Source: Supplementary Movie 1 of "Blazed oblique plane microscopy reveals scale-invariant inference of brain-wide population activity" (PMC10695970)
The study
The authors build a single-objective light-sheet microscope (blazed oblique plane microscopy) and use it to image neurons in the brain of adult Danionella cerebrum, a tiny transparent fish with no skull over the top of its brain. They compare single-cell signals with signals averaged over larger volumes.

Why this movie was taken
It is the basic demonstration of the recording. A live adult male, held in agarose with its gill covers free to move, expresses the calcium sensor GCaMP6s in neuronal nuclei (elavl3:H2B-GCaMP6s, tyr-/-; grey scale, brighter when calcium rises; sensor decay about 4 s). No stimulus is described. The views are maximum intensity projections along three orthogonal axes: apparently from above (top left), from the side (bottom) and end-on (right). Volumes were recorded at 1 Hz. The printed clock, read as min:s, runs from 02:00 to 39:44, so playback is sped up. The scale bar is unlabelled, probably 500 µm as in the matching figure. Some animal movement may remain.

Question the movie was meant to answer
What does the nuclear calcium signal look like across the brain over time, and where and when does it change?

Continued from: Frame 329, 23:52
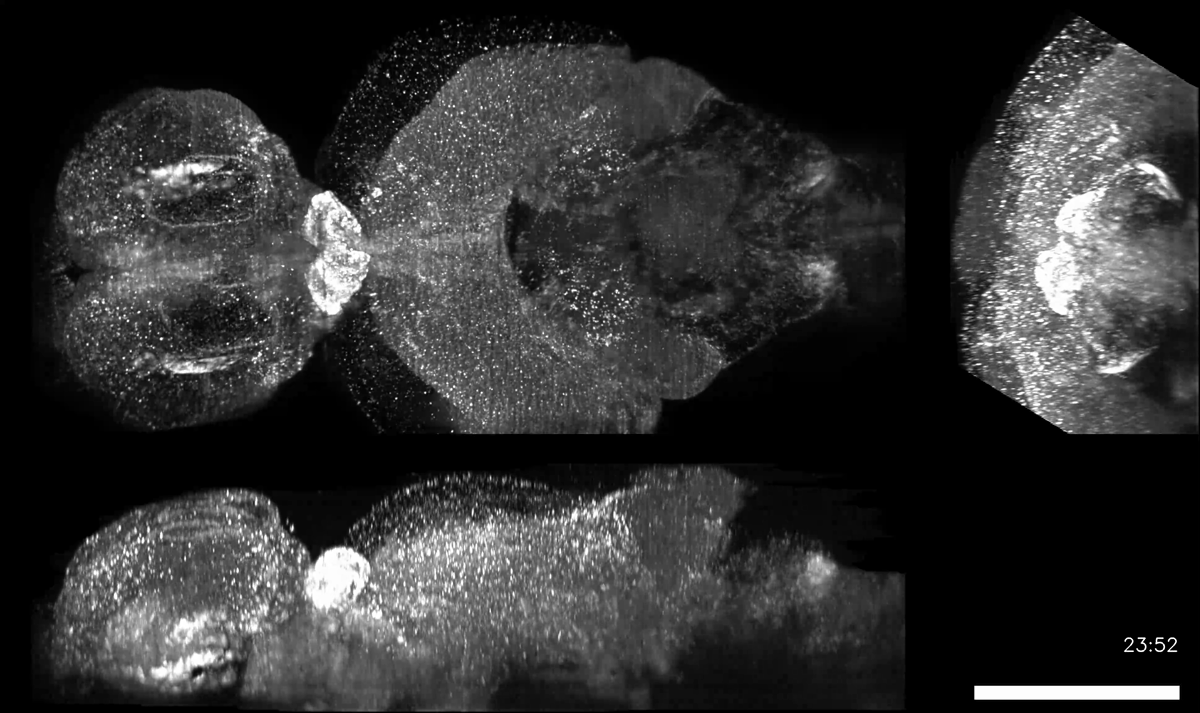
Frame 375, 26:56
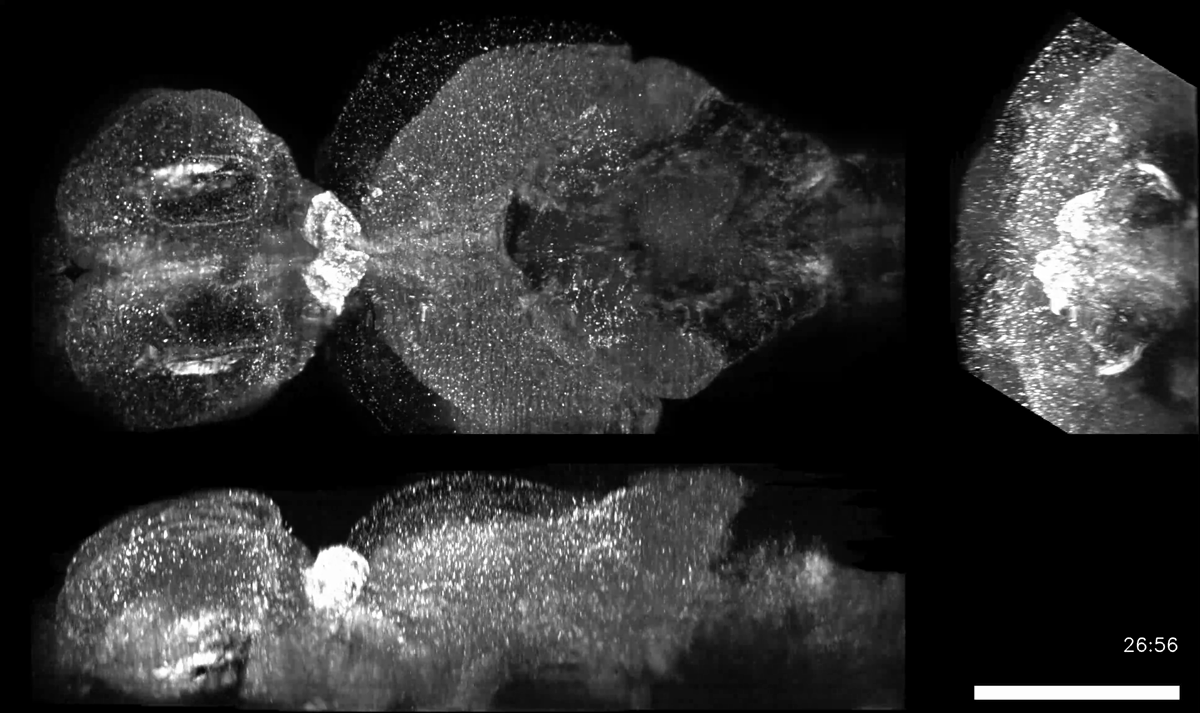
Telencephalic activity again shifts between local groups, and then deeper regions join in before the animal moves. Nuclei at the posterior telencephalic edge stand out at 24:24. By 24:52 they have thinned while anterior nuclei are bright, and by 25:56 the balance has partly evened out. This repeated alternation supports partly independent circuits.

At 26:24 a deep midline patch just behind the habenulae and a compact group under the rear of the tectum flash for one sample, the group strongly on one side and only faintly on the other, while anterior telencephalic nuclei brighten. Nearly all of it is gone by 26:28. Outlines are stable, so these are calcium rises, perhaps sensory or premotor.

A separate rise comes at 26:44 to 26:48: the diencephalic patch before the habenulae gains about a fifth, with the posterior telencephalon and its ventral midline, and the centre of the habenulae brightens.

By 26:56 the fish is probably moving: nuclei behind the habenulae are streaked and the habenular and midbrain outlines are distorted, so local dimming there cannot be read as less firing. The diencephalic rise thus precedes visible movement by about 8 to 12 s, whereas the 26:24 flash ended half a minute earlier and need not be linked to it.

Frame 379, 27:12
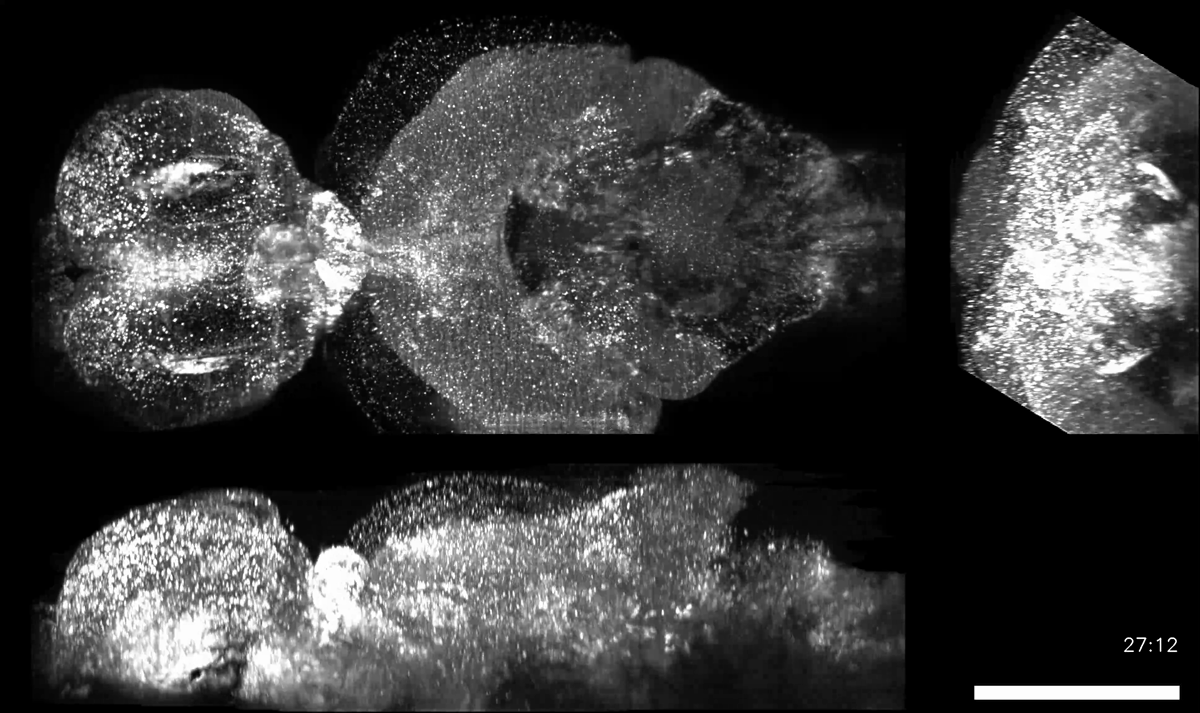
A second large calcium event now recruits neurons across the telencephalon, deep diencephalon, midbrain and hindbrain, again in close association with movement. At 27:00, after the 26:56 disturbance, the outlines are restored and the anterior telencephalon and the deep midline are already up together, each by roughly a fifth. By 27:04 the fish moves again, streaking tectal nuclei and displacing one side of the brain, and the midline patch before and below the habenulae and the midbrain cells behind it rise further.

By 27:08 most outlines are back, apart from one tectal margin that stays altered, and nuclei are dense through both hemispheres. At 27:12 the anterior telencephalon is at its peak, up about 70%, and the diencephalic patch is still nearly 80% up, whereas the deep midbrain has already lost half its rise. Nuclei of the outer tectal rim change little.

The habenulae split as before: their centre brightens by up to 30% while the outer rim dims by about a fifth, probably two populations with opposed drive.

The recurrence supports a shared state, perhaps arousal with struggling, and movement feedback could contribute. Telencephalon and deep midline rise together here, so the deep lead suggested at 17:40 is not a fixed order.

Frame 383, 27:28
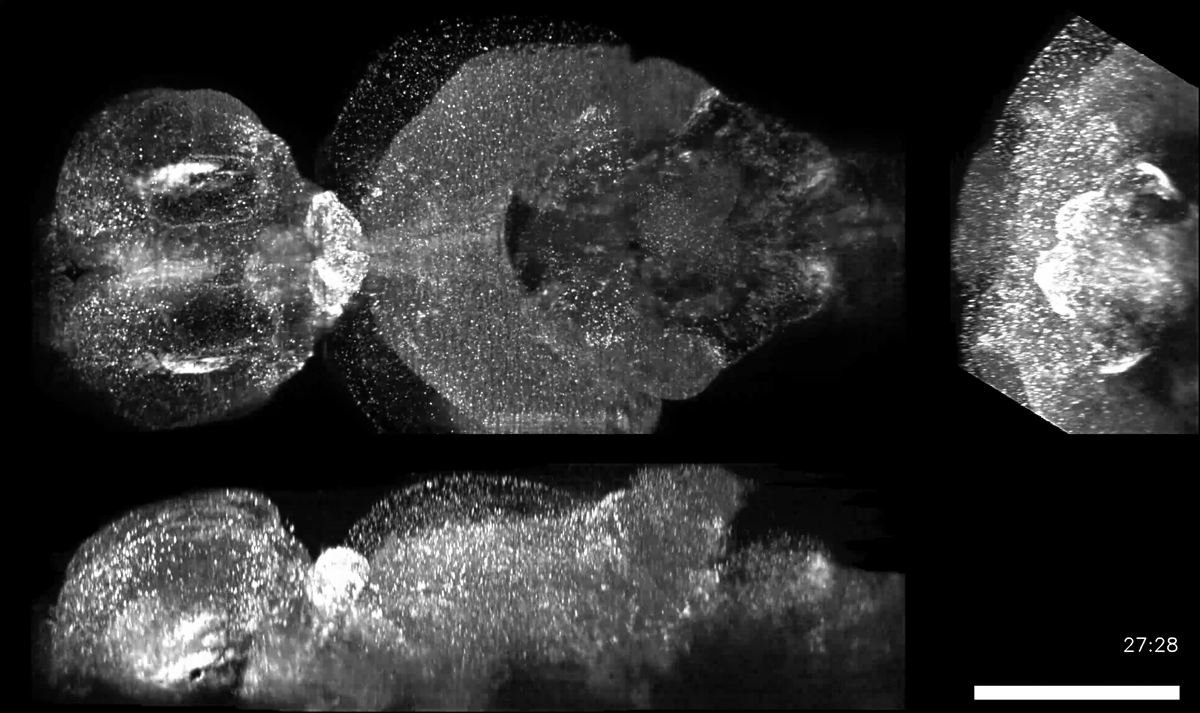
The second large event is ending region by region, and again two deep populations behave differently. Midbrain cells behind the habenulae are down to a small residue by 27:20. The diencephalic patch in front of the habenulae lasts much longer: it is still up by about 40% at 27:28, when the anterior telencephalon has fallen to under a fifth above its earlier level. So the diencephalic cells outlast the telencephalon as well as the midbrain, probably by continued firing, although slower clearance of nuclear calcium could contribute.

The telencephalon empties differently this time: after 17:44 it thinned from the rear, but now bright groups remain at both front and rear, with fewer nuclei in between. The global burst probably breaks back into local circuits with their own persistence. The deep telencephalic bands persist too, and the hindbrain margins fade slowly.

The habenulae are returning toward balance: the outer rim, dimmed by about a fifth at 27:12, has regained half of that by 27:28, while the excess in the centre shrinks. This looks like gradual release of rim cells from inhibition. The caudal hindbrain groups show no change beyond their usual fluctuation. One tectal margin is still displaced, but the nuclei compared here are in register.

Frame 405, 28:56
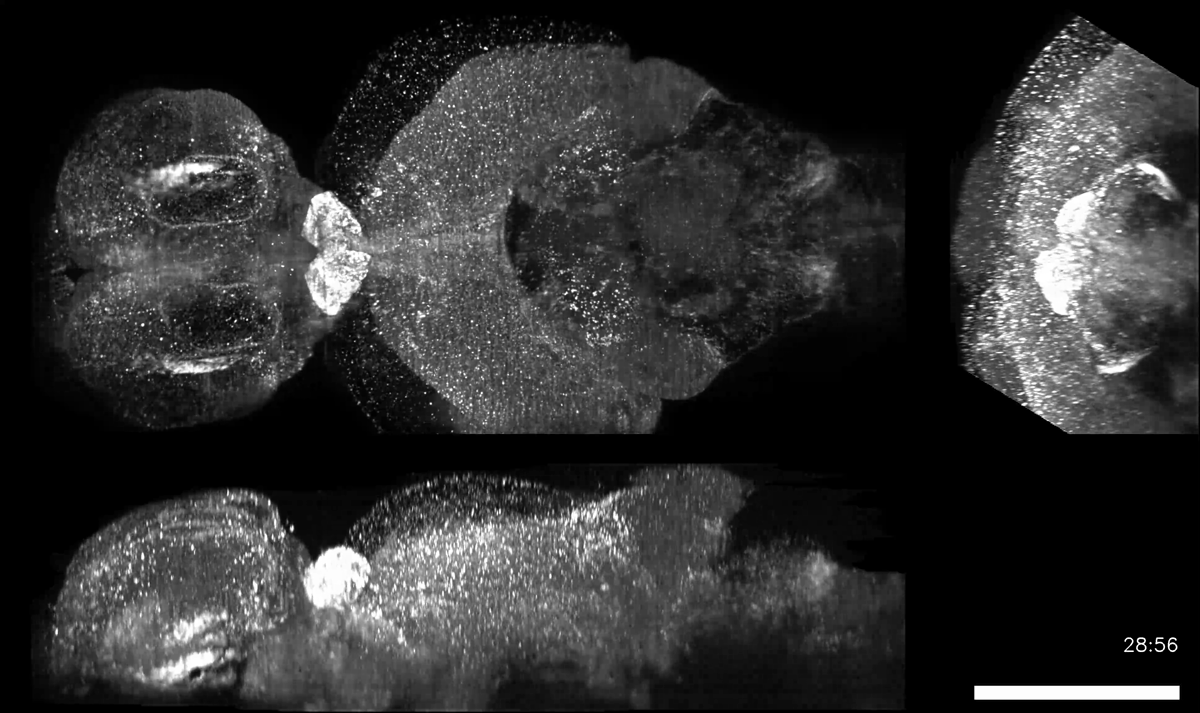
The telencephalon settles from the large event into an unusually quiet state, while the habenulae regain their balance. Bright nuclei are still numerous at front and rear through 27:44 and decline unevenly. A small recovery at 28:08 to 28:12, only some 5 to 8%, involves front and rear together without a clear deep midline burst. It coincides with the displaced tectal margin returning to its place, so a small posture change may have driven it; local re-excitation is the alternative. Nuclei then fade quickly from 28:28.

By 28:56 the anterior telencephalon is about 8% and its ventral midline about 14% below their level before the event, with fewer bright nuclei at both ends. This undershoot suggests that circuits are temporarily less excitable after the burst, through inhibition or fatigue. The diencephalic patch is back near its own baseline.

The outer rim of the habenulae has recovered fully and is very slightly brighter than before the event, while their centre is back to baseline. These opposite courses argue against bleaching and fit release of the rim from inhibition. The caudal hindbrain groups are dimmer by 28:56. Scattered midbrain nuclei remain bright, so the quieting is not brain-wide silence.

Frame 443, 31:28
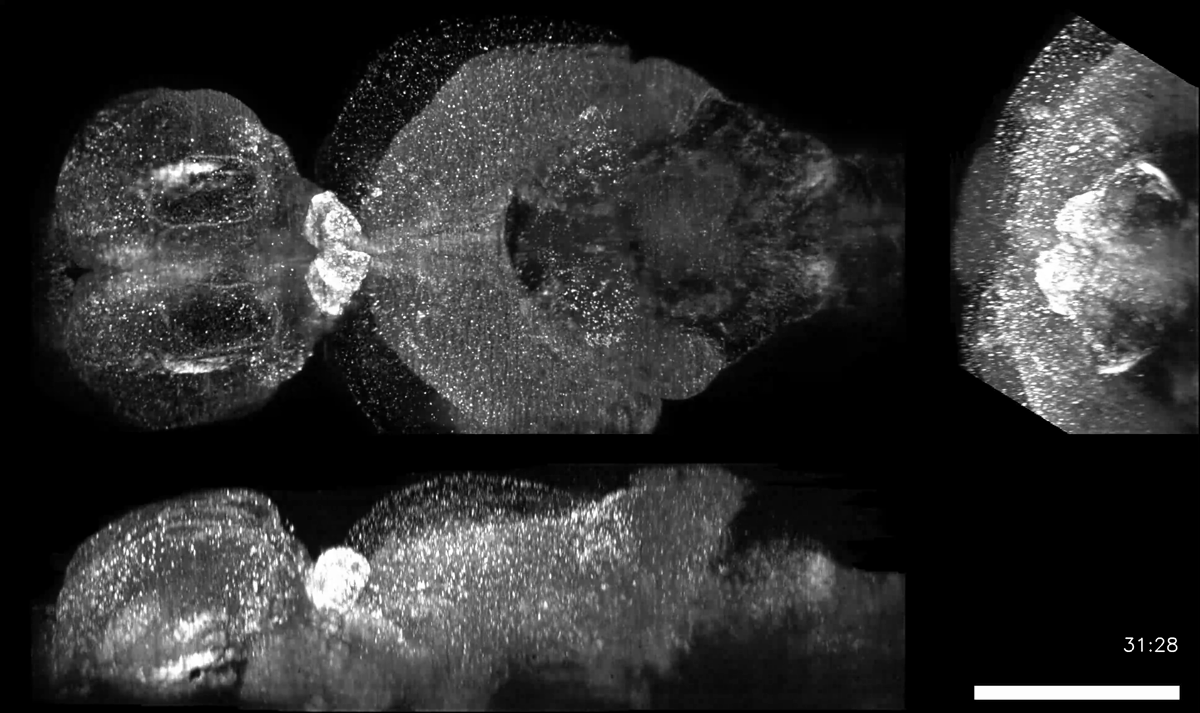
Telencephalic neurons rebuild their activity gradually, without another movement-linked, brain-wide event. The region is still sparse at 29:20. Nuclei near its posterior edge, including deeper ones, then brighten, and by 30:12 bright nuclei are more numerous at front and rear; both groups fluctuate from sample to sample through 31:28 without a lasting drop. This recovery over a minute or more is much slower than sensor decay, so it probably reflects repeated firing as local circuits regain excitability after the quiet state. No strong deep midline burst appears.

The habenulae begin to change before anything else does. From about 31:20 their central part brightens by about a tenth and their outer rim dims by 6 to 8%, the same opposed pattern seen during the large events, and it holds at 31:28. The diencephalic patch and the anterior telencephalon have risen by no more than a few per cent in the same samples, and the outlines are stable. A shift in drive to the habenulae may therefore be starting while the rest of the brain is still in its ordinary state. In zebrafish, spontaneous habenular activity is driven by forebrain input (PMC9450562), so that drive could come from telencephalic cells too few to stand out here. The outer tectal rim changes little.

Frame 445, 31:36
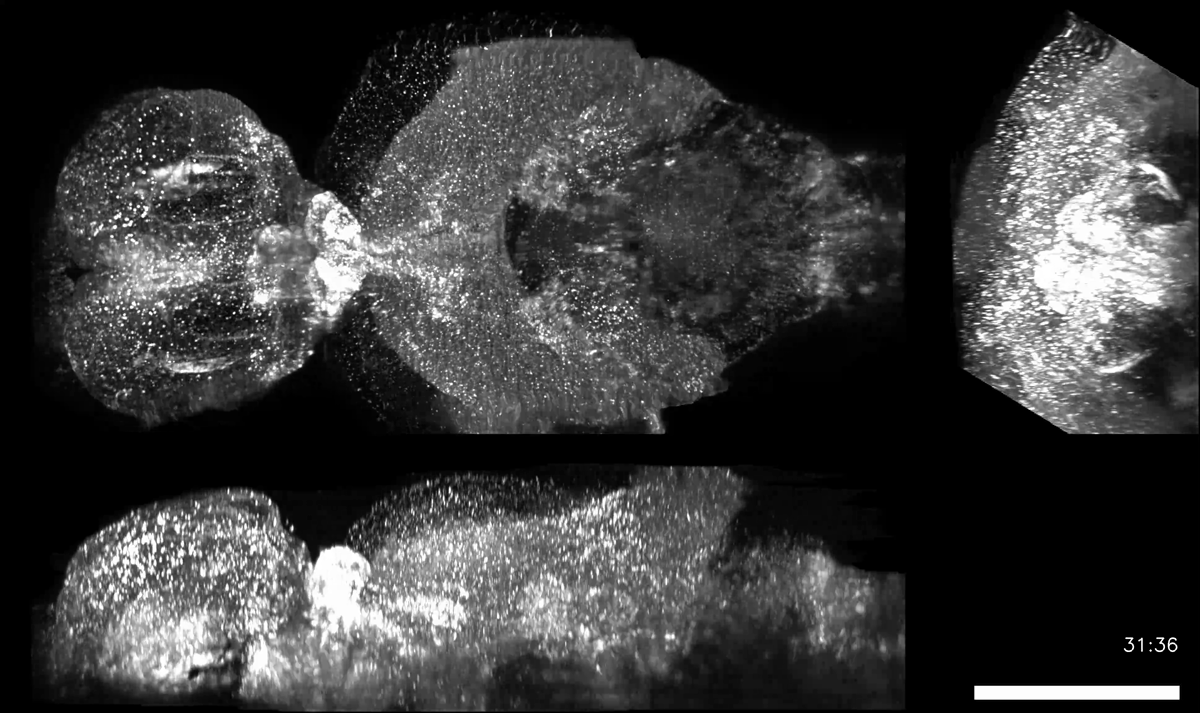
A third large calcium event now recruits the telencephalon, deep diencephalon, midbrain and hindbrain, and again the fish is moving. At 31:32 the brain is still in its 31:28 state, with the deep midline quiet. By 31:36 nuclei are densely bright through both hemispheres, the patch before and below the habenulae is up about 60%, and the anterior telencephalon and the deep midbrain band about 40%, with the hindbrain margins also rising. The tectal edge is shifted and nuclei near the habenulae are streaked, but displacement would not light whole deep populations while the side-view outline largely holds.

No region clearly leads: all rise between one sample and the next. Onset therefore takes less than 4 s, fitting a fast shared drive such as arousal with struggling, although activity and movement cannot be ordered. Only the deep telencephalic bands have not yet joined.

The habenulae look brighter overall because their central part jumps by more than a quarter, but the outer rim dims further, to about a tenth below baseline. Their opposed pattern, present since 31:20, thus sharpens as the event begins, and it precedes both the rise elsewhere and the visible movement. The unequal gaps since 17:40 and 27:04 argue against a regular rhythm.

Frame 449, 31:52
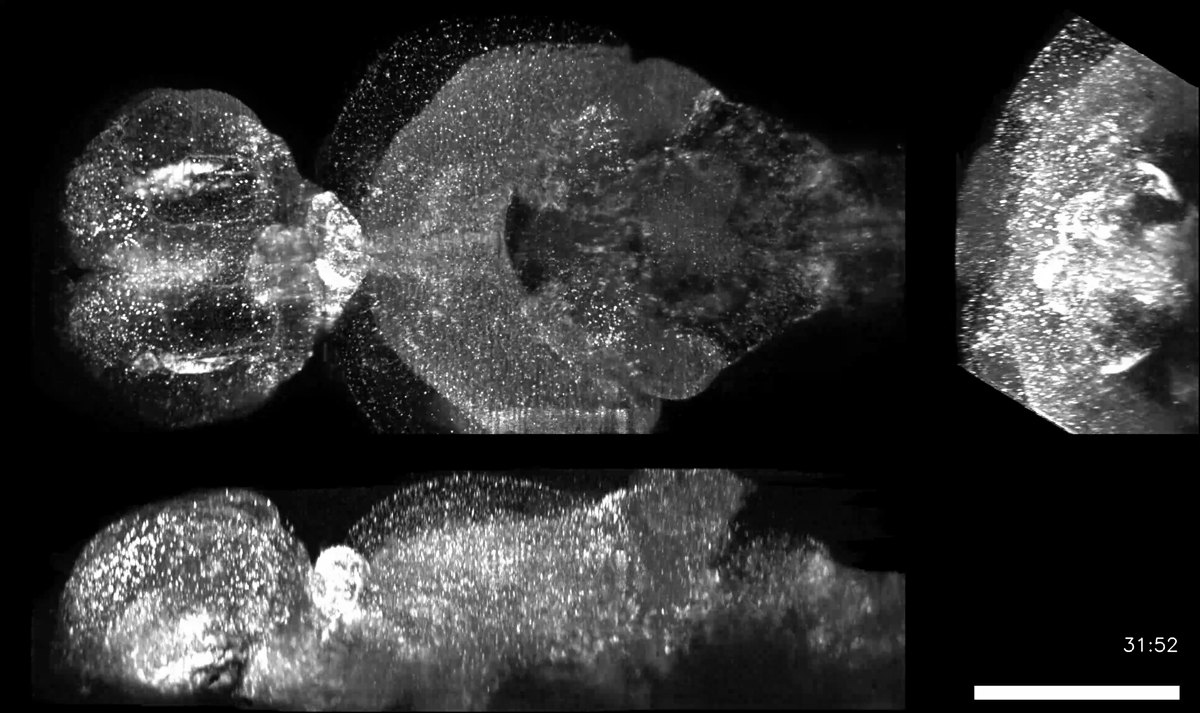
The third event peaks and then breaks up region by region. At 31:40 anterior telencephalic nuclei are densely bright, more so in one hemisphere, with the deep diencephalon, midbrain and hindbrain also at or near their peak. The deep midbrain band behind the habenulae has lost half its rise by 31:44 and nearly all by 31:52. The telencephalon declines more gradually, leaving anterior groups on both sides at 31:52, as after 17:44. The diencephalic patch again lasts longest of the three, still about 60% up at 31:52. This strengthens the case for brief midbrain firing and sustained firing in diencephalon and telencephalon.

Cells below the tectal surface join by 31:40, one sample after the deep band, and are fading by 31:52. The deep telencephalic bands rise from 31:40 and hold. The caudal hindbrain groups brighten only at 31:36 to 31:40 and are back near baseline at 31:44.

The outer rim of the habenulae dims to about a quarter below baseline, its deepest fall so far, while the centre stays about a fifth up, so this is strong opposed activity and not general dimming.

From this event on, the front margin of the telencephalon stays set back and one tectal margin is shifted, so the fish now lies slightly differently.

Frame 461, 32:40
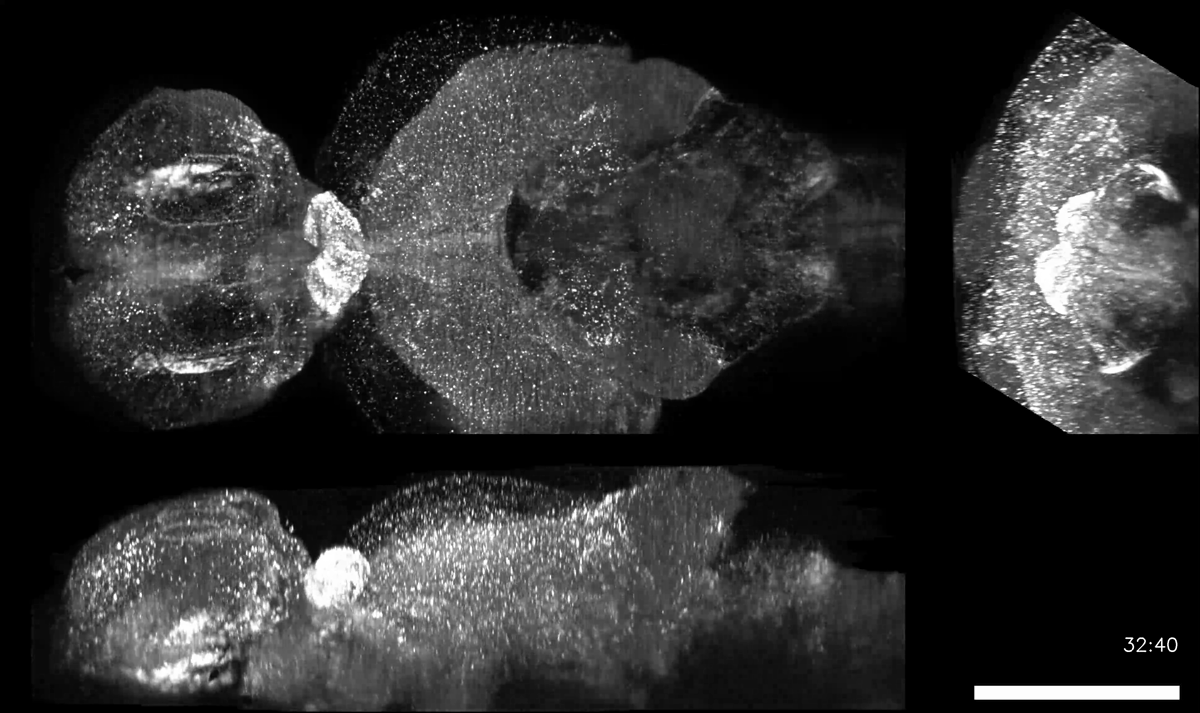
The brain settles from the third event through one small disturbance. Anterior telencephalic nuclei thin by 32:08 while a posterior group, still brightening slightly, persists. At 32:16 the deep midbrain rises again by about a tenth, with a weaker rise in the diencephalic patch, while front and rear telencephalon barely change; most of it has faded by 32:40. At the same sample the displaced tectal margin snaps back, as at 18:44 and 28:12, so this small rise probably goes with another movement and need not be a rebound of the circuits themselves.

The patch before the habenulae is largely quiet by 32:40. The habenular rim, still about 15% down at 32:20, recovers to baseline by 32:40 as the centre loses its excess, so the habenulae look evenly filled again. The same recovery followed the second event, which supports a repeatable cycle in which rim cells are suppressed and then released; inhibition is a guess and the direction of any influence is unknown.

The caudal hindbrain groups show only small fluctuations, with no clear late brightening. The front margin of the telencephalon remains set back from its place before 31:36, so its dimmer front partly reflects lost view and cannot be read simply as less firing.

